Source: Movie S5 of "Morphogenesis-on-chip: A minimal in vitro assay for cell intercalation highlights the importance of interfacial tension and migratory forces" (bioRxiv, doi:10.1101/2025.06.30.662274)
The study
The authors confine groups of four cells (quadruplets) on small adhesive micropatterns, film them live, and ask how cell contacts and forces relate to neighbour exchange outside a whole tissue.

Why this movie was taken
It belongs to the basic description of MDCK epithelial quadruplets on a cross-shaped, fibronectin-coated pattern. No drug or other perturbation is mentioned. The cells stably express far-red LifeAct, which labels filamentous actin. Left panel: apparently transmitted light, with a clock (hours:minutes). Right panel: apparently the LifeAct signal of the same quadruplet in inverted grey, so darker means more actin. The small inset at lower left appears to be a fixed reference picture of the pattern (green) over an averaged actin image. In the paper, the contact between two opposite cells in the middle is called the central junction. The clock runs from 00:00 to 09:50 h over 60 frames, about 10 min per frame. Scale bar 20 µm.

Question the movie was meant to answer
How do the shapes, positions and contacts of the four cells behave over several hours on this pattern, and does the central junction change?

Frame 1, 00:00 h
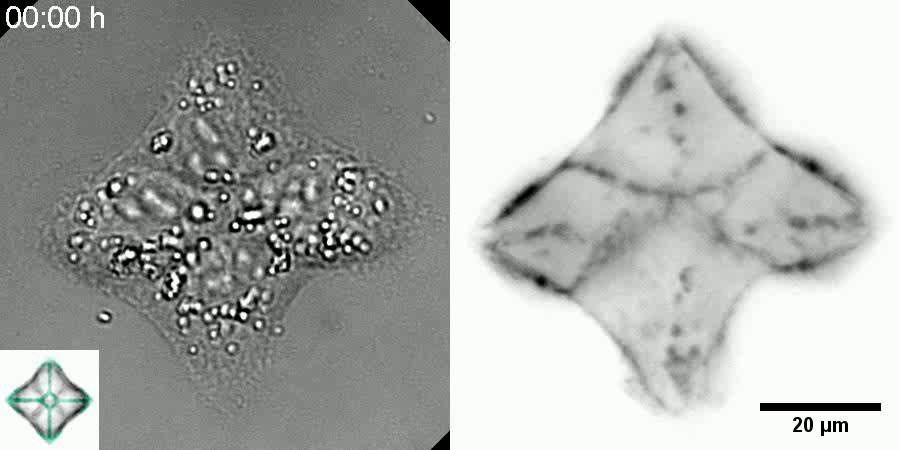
Four MDCK cells form a miniature epithelium, each holding one arm of the fibronectin cross and meeting its neighbours in the middle. Cells grip the matrix through integrins and each other through E-cadherin, and both adhesions connect to contractile actomyosin. In epithelia generally, a junction's length reflects the balance between actomyosin tension, which shortens it, and adhesion plus pulling by the cells around it. In a neighbour exchange (T1), the central junction shrinks to a four-way vertex and a new one grows between the other two cells. The movie asks whether four cells alone, unperturbed, remodel this junction.

The quadruplet is already spread and cohesive, its nuclei lying toward the centre. LifeAct marks inward-curved actin bundles along the free edges, strongest in the left and right cells; these probably carry tension across the non-adhesive gaps between arms. Actin spots along the arms probably sit over the adhesive bars. The upper cell's boundary bows down toward the lower cell, and these two appear to share a central junction a few micrometres long that keeps the left and right cells apart. The left–lower contact is broad and diffuse, perhaps because it is tilted or overlapping, and the right-hand vertex is ambiguous. One frame cannot show whether the junction is stable.

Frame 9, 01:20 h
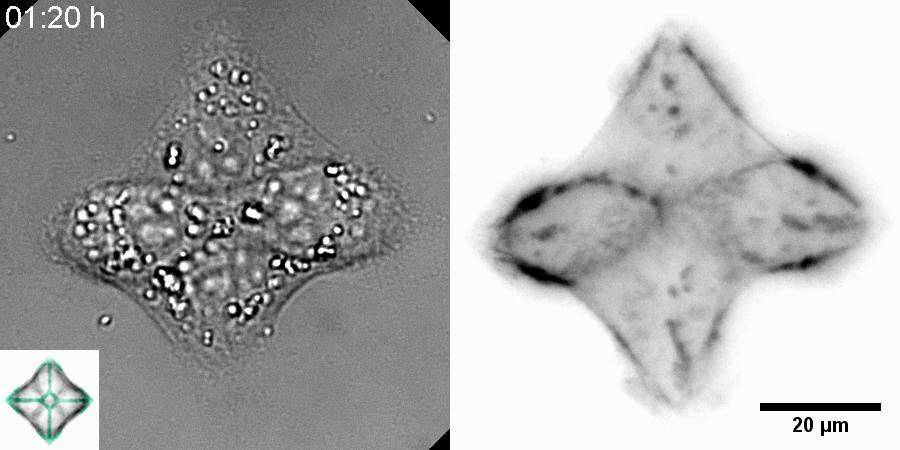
The quadruplet hovers close to a four-way vertex, with an upper–lower contact only about 2–4 µm long. The contact comes nearest to vanishing around 01:00. The study's own outlines of these cells (companion Movie S6) show a left–right contact of about 1.5 µm in that single frame, upper–lower contact again at 01:10, and about 4 µm of it by 01:20. In LifeAct the right cell's inner end is too blurred for me to confirm this, so any crossing lasts minutes and is not a completed T1. The actin-rich stub present since 00:00 stays attached to the left cell's inner end and probably belongs to the left–lower border.

The left and right cells meanwhile round up. The left cell's border with the upper cell changes from a sagging line to an arch bulging into the upper cell, and the right cell's border straightens; yet the left cell's inner end draws back by a micrometre or two rather than pressing inward. LifeAct thickens along the left cell's free edges, and more modestly along the right cell's. Contractile actomyosin there probably raises cortical tension and rounds these cells, although their arms stay anchored. Weaker tension in the upper cell could give the same curvature; actin alone does not measure force.

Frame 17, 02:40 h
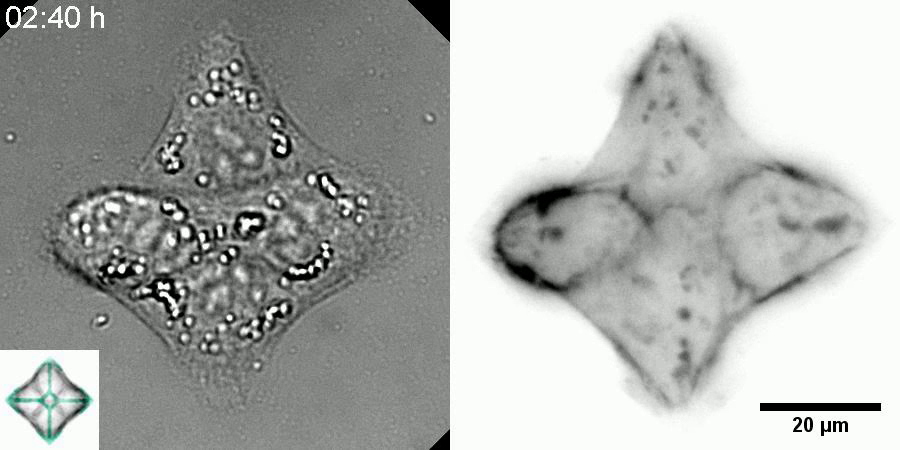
The quadruplet moves away from the near-four-way state, and the upper–lower contact lengthens from about 4 µm to 8–10 µm, mostly between 02:10 and 02:30. At 01:30–01:40 the right cell's pointed inner end still reaches toward the left cell, but from about 01:50–02:00 it has a blunt, rounded inner border. The left cell's inner end also draws back, by about 3 µm since the start, so the two side cells now leave room for the lower cell to meet the upper one along a faint actin line. Similar reversals occur in the fly notum, where cells reaching a four-way vertex often rebuild the original contact (PMC5703647).

LifeAct along the right cell's upper free edge drops by about a third between 01:30 and 02:10, while the left cell stays rounded and actin-rich. Lower contractility on the right may have shifted the balance, though active withdrawal of its inner end or spreading by its neighbours would also fit. The notch between right and lower cells opens into a straighter shared edge. From about 01:30–01:40, actin concentrates at a kink in the left–upper border, probably a locally tensed junction. The central junction itself carries little actin, so strong cable-driven shortening looks unlikely now.

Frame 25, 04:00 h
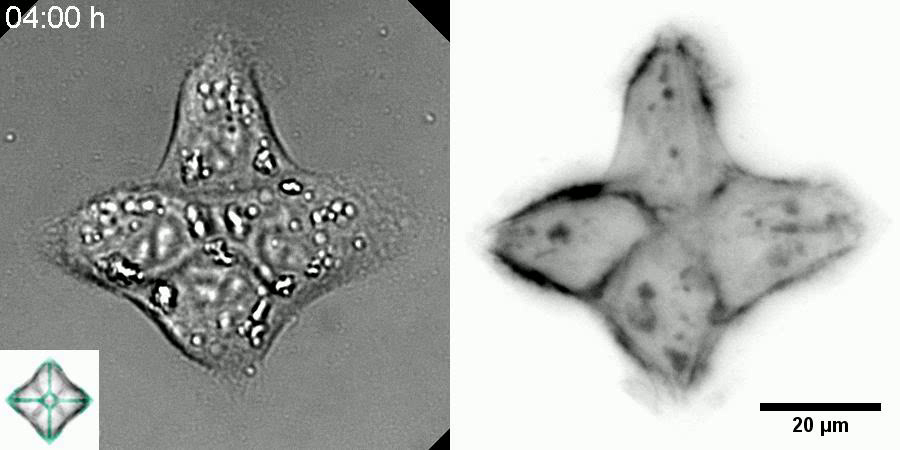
The quadruplet again nears a neighbour exchange, now with contraction spreading to the upper and lower cells. The upper cell narrows above its base from about 24 to 18 µm, mostly after 03:00: its free edges curve inward and LifeAct thickens on both sides of its tip, probably as actomyosin tension rises. By 04:00 the lower cell has drawn its tip in slightly, leaving faint actin traces outside, and its inner end has become a dome.

The left–lower border sharpens in LifeAct. It still bulges into the lower cell at 03:50, then straightens within ten minutes, suggesting that the lower cell's rising cortical tension or pressure now balances the left cell's. The right cell moves the other way: LifeAct fades further along its upper free edge by 03:50, it loses its rounded inner border, and it spreads toward the left cell. The upper–lower contact stays about 5–7 µm long until 03:30, then shrinks to roughly 2–3 µm at 03:50–04:00. Transmitted light suggests that the side cells almost meet between the upper cell's base and the lower dome, but the central actin is diffuse and shows no new left–right junction. This is a second close approach, and I would not yet call a T1.

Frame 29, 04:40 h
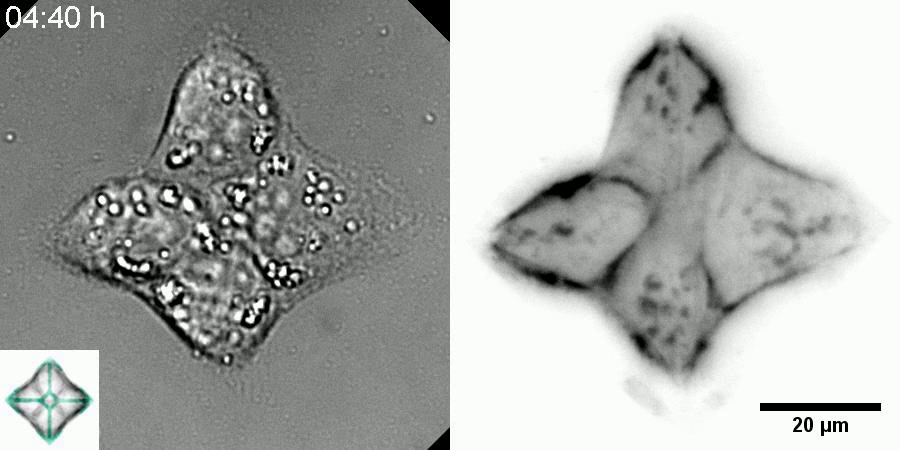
The lower cell meets the upper cell along a longer front again, so the quadruplet retreats a second time from an exchange. The recovery comes early: by 04:10–04:20 a thin LifeAct line already crosses the upper cell's base above the lower dome, and the contact is about 4–6 µm long. It lengthens no further by 04:40, when the slightly denser lower cell reaches up between the left cell's rounded end and the right cell's straight inner edge. Some of this band could be a thin overlap of the lower and right cells, so the exact length is uncertain.

Actin-rich contraction continues in the upper and lower cells: the upper cell rounds with a thick right flank, and the lower cell becomes compact as its outer end draws in by a further 2 µm or so. This may squeeze cell material inward, although active protrusion would also fit. The weakly outlined right cell instead spreads, climbing the upper cell's flank from about 04:20 as their shared border sharpens in LifeAct. The left cell stays rounded, but LifeAct starts to weaken along its lower free edge.

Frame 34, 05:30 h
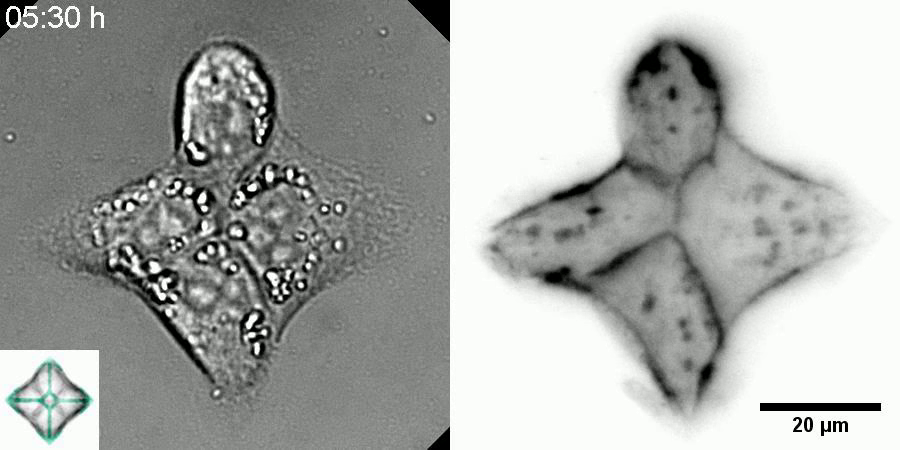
The quadruplet now completes a neighbour exchange. The lower cell's inner end tapers and its contact with the upper cell shortens gradually, from 4–6 µm at 04:40 to about 3 µm at 05:00. The cells pass through a four-way vertex around 05:10–05:20; in LifeAct the X shape is clearest at 05:20, whereas the study's own outlines (Movie S6) place the switch by 05:10. By 05:30 the left and right cells share a new junction roughly 8–9 µm long, separating the upper and lower cells.

From 05:10 the lower cell re-extends its outer tip by about 6 µm along its arm while its inner end withdraws, probably shifting its body away from the centre. The left cell loses its rounded inner end and advances inward; LifeAct, already fading along its lower free edge, now thins along its upper one too, suggesting that this cell relaxes. The upper cell rounds further, with actin-rich flanks and a narrower base, so its contraction probably helps too. The new junction is only faintly labelled, while LifeAct sharpens along the lower cell's side borders; spreading and withdrawal by the cells may therefore drive the exchange more than a central actin cable. Its persistence remains untested.

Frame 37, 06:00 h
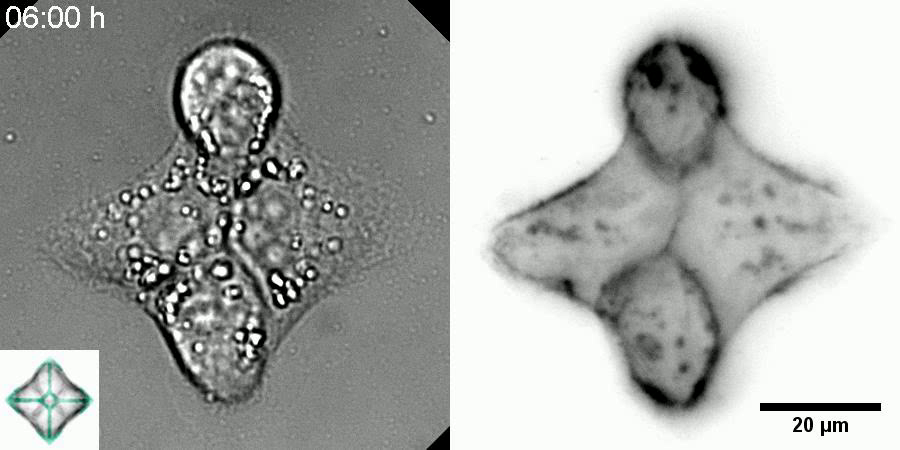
The neighbour exchange holds, and the left and right cells extend their new junction. It grows steadily, by about a micrometre per ten minutes, from about 8 µm to 11–12 µm, keeping the upper and lower cells apart. It stays faint in LifeAct, as expected if neighbouring cells open the contact rather than a local actin cable; in fly embryos too, new contacts elongate with contractions of the surrounding cells (PMC4775222).

The lower cell reverses its earlier outward extension: its pointed tip becomes blunt, thick actin gathers on both sides of it, and the cell rounds into an oval. Because its inner end also withdraws, pulling toward the arm alone no longer explains the growth. Its straight border with the left cell bows into that cell and becomes diffuse, perhaps tilted or overlapping. Meanwhile LifeAct keeps thinning along both of the left cell's free edges and is weakest at 05:50–06:00.

Contraction of the lower cell at 04:40 did not produce a lasting exchange. The right cell's upper edge was already poor in actin then, so the difference now is probably the left cell's relaxation, which lets two spread side cells meet between two rounded, contractile ones.

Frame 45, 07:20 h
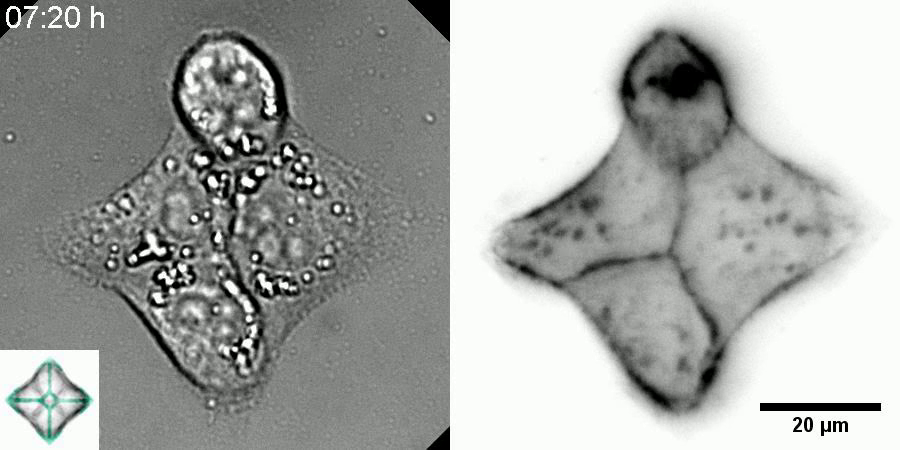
The new left–right junction persists even as the lower cell relaxes and spreads again, so the exchange no longer looks like a brief fluctuation. The junction stays roughly 12–14 µm long and becomes straighter and clearer in LifeAct by 07:10–07:20, probably as the contact matures or turns more upright.

From about 06:30 the lower cell flattens from an oval into a broad wedge: its nucleus becomes easier to see, its left free edge lengthens and straightens, and it advances along the left cell's flank. Their diffuse border becomes a sharp, nearly transverse line, consistent with a tilted or overlapping contact resolving, perhaps with added junctional actin. This respreading does not restore upper–lower contact, so rounding of both end cells, which I linked to the exchange at 06:00, is not needed to maintain it. LifeAct also returns partly along the left cell's free edges from 06:20, without reaching its level before the exchange; if low edge tension in this cell helped to open the junction, its lowest level is not needed to keep it.

The upper cell remains rounded, while its dense actin shifts from the right flank toward its middle; whether this is cortical contraction or another actin assembly is unclear.

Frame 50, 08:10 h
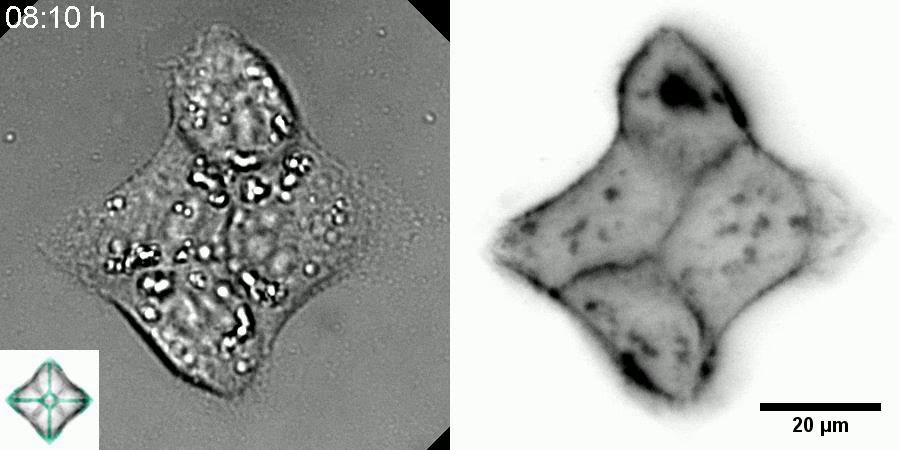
The exchanged arrangement now survives the upper cell's respreading too, so the left–right junction does not seem to need a rounded cell at either end. The upper cell loses its high-contrast round outline, regains a pointed outer tip and broadens at its base, probably as cortical tension falls or adhesion to its arm strengthens. Its border with the right cell sharpens in LifeAct from 07:40 and straightens by 08:00, while its border with the left cell stays diffuse, perhaps because it is tilted. The left–right junction swings oblique as its upper end shifts toward the right cell. Its length stays roughly 14–15 µm, but its LifeAct line fades somewhat against the cells beside it, so the clearer line at 07:20 was not a fixed, mature state; the turning contact may be more tilted.

The upper cell's dense actin mass persists through respreading, favouring an assembly distinct from the contractile cortex. The lower cell builds a thick actin patch at its outer left edge from 07:30, and its inner borders curve, suggesting renewed, mild contraction. By 08:10 a LifeAct arc crosses the right cell's arm, with faint actin traces beyond, probably its body starting to retract from a thin outer margin.

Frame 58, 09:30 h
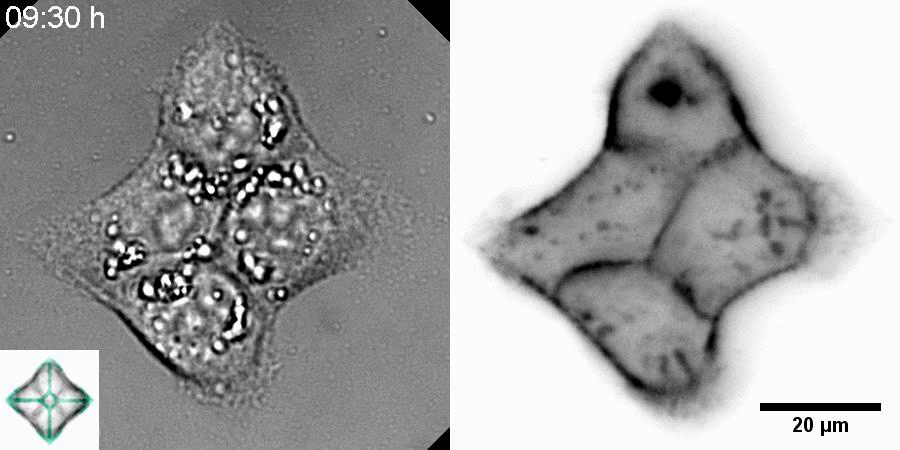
The quadruplet keeps its exchanged arrangement, now about four hours old. The left–right junction stays oblique and lengthens slightly, from about 14 µm to 16–17 µm, as the right cell bows gently into the left one. Its LifeAct line sharpens from about 08:40 and regains the contrast it had at 07:20. LifeAct also rises across the cell bodies, so only part of this reflects actin gathering at the junction. The upper–left border, long diffuse, also becomes traceable near its free edge by 09:20–09:30, probably because the contact turns more upright or gains junctional actin; the junction's upper vertex remains blurred.

The lower cell rounds again: its outer actin patch disperses into a continuous rim, and its border with the left cell domes. From 09:20, actin concentrates on its right-hand border, which shortens as the notch at the free edge moves inward. Local actomyosin contraction probably helps, but lower-cell rounding could do the same. None of this restores upper–lower contact.

The right cell's thin outer margin persists beyond its actin arc, which weakens around 08:40–08:50 and then reappears, so the sustained retraction I suggested at 08:10 is not supported. From 09:00 the left cell, too, extends a thin margin, about 2 µm further along its arm.

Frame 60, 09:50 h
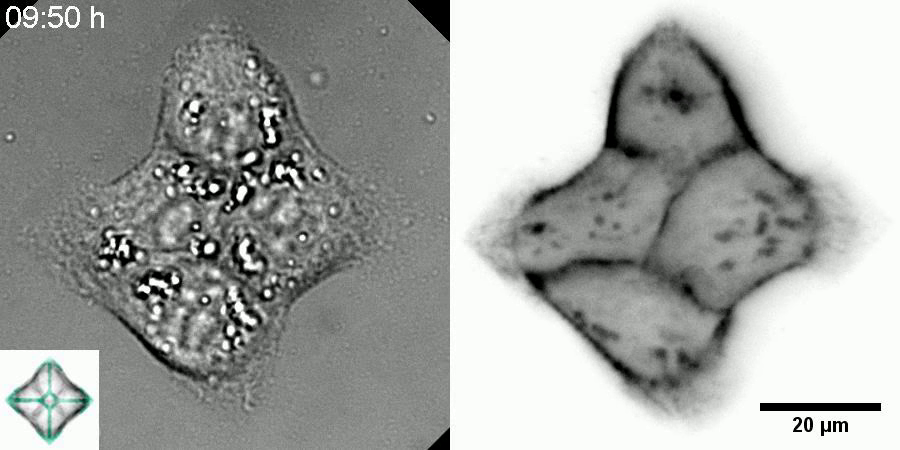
The exchange holds to the end of the movie, about 4 h 20 min after it appeared. The left–right junction stays roughly 16–18 µm long and continuous in LifeAct, while the cells around it keep changing shape.

The lower cell relaxes again: its domed border with the left cell flattens, mostly by 09:40, and their outer vertex shifts outward along the free edge, where actin gathers. At its outer end the actin rim breaks up and a faint, streaky margin lies beyond it, probably spreading lamella. Its shared edge with the right cell stops shortening and its actin becomes patchier, so the contraction I suggested at 09:30 was brief. In the left cell a curved actin edge now crosses the arm, but the faint margin outside it still reaches as far out as before or farther. As in the right cell, this looks more like a thin lamella in front of a contractile arc than a cell pulling away.

The upper cell's dense actin mass breaks into smaller spots, probably by disassembly or dispersal, while its flanks stay actin-rich. Its border with the left cell darkens near the free edge.

This unperturbed quadruplet thus approached exchange reversibly before one lasting T1, probably through shifting tension and spreading among the four cells. LifeAct alone cannot prove the forces.

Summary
Four MDCK cells form a minimal epithelium: adhesion to the fibronectin cross anchors each cell to an arm, cell–cell adhesion holds the group together, and contractile actomyosin probably sets each cell's tension. At 00:00 the upper and lower cells share a central junction of only 2–3 µm. It nearly vanishes around 01:00, lengthens to 8–10 µm by 02:30, shrinks to 2–3 µm at 03:50–04:00 and recovers to 4–6 µm by 04:20. Meanwhile the cells round and respread at different times. The lower cell's inner end then tapers away, the cells pass a four-way vertex around 05:10–05:20, and by 05:30 the left and right cells share a new junction of 8–9 µm. It reaches about 12 µm by 06:00 and 16–18 µm by 09:50. It persists while the lower cell rounds and spreads repeatedly and the upper cell respreads. The new junction is at first poorer in actin than the free edges, so shape and tension changes across whole cells, rather than a central actin cable, probably drove the exchange.

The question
The movie answers this clearly for one quadruplet's arrangement, but only partly for mechanism. The cells keep their arms and stay cohesive, yet their outlines and contacts change over tens of minutes. The central junction does change: by 05:30 upper–lower contact is replaced by left–right contact, a T1, which lasts to the end, about 4 h 20 min. The earlier approaches are less certain because central actin is diffuse and contacts may tilt or overlap. The study's own outlines of these cells (Movie S6) score a one-frame crossing at 01:00, which LifeAct alone does not let me confirm, and none at 04:00. LifeAct does not measure force, and one quadruplet cannot give the frequency of exchange (the study reports 17 of 45 quadruplets over about 12 h) or show whether the new state is permanent.

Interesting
1. Both side cells lose free-edge actin before the lasting exchange: the right cell's upper edge by 02:10 and again by 03:50, the left cell from 04:10 on its lower edge and 05:10 on its upper edge, lowest at 05:50–06:00. The lower cell's contraction at 04:40, with the left cell still rounded, gave no lasting exchange. Relaxation of the side cells may permit T1s, although the left cell's edge actin partly returns from 06:20 without reversing this one. Confidence is low to moderate; test by optogenetically raising or lowering RhoA activity in single cells, with traction-force imaging.

2. The new junction lengthens while faint. Its LifeAct contrast rises at 07:10, dips at 08:10 as the junction turns oblique, and returns after 08:40, when LifeAct also rises in the cell bodies. Contact growth may precede actin maturation, which could then stabilise it. I am fairly sure that growth comes first but unsure of the cause, since a tilted contact could look faint. Test with three-dimensional E-cadherin, myosin and actin imaging, and junction ablation at different ages.

3. The upper cell's dense actin mass moves from its flank to its middle, persists through respreading at 08:10 and breaks up by 09:50. It may be an assembly separate from the contractile cortex, such as an apical or endocytic structure, or a remnant of cortical contraction. The mass is clear, its identity is not; test with confocal stacks, apical and endocytic markers, and Arp2/3 or formin inhibition.

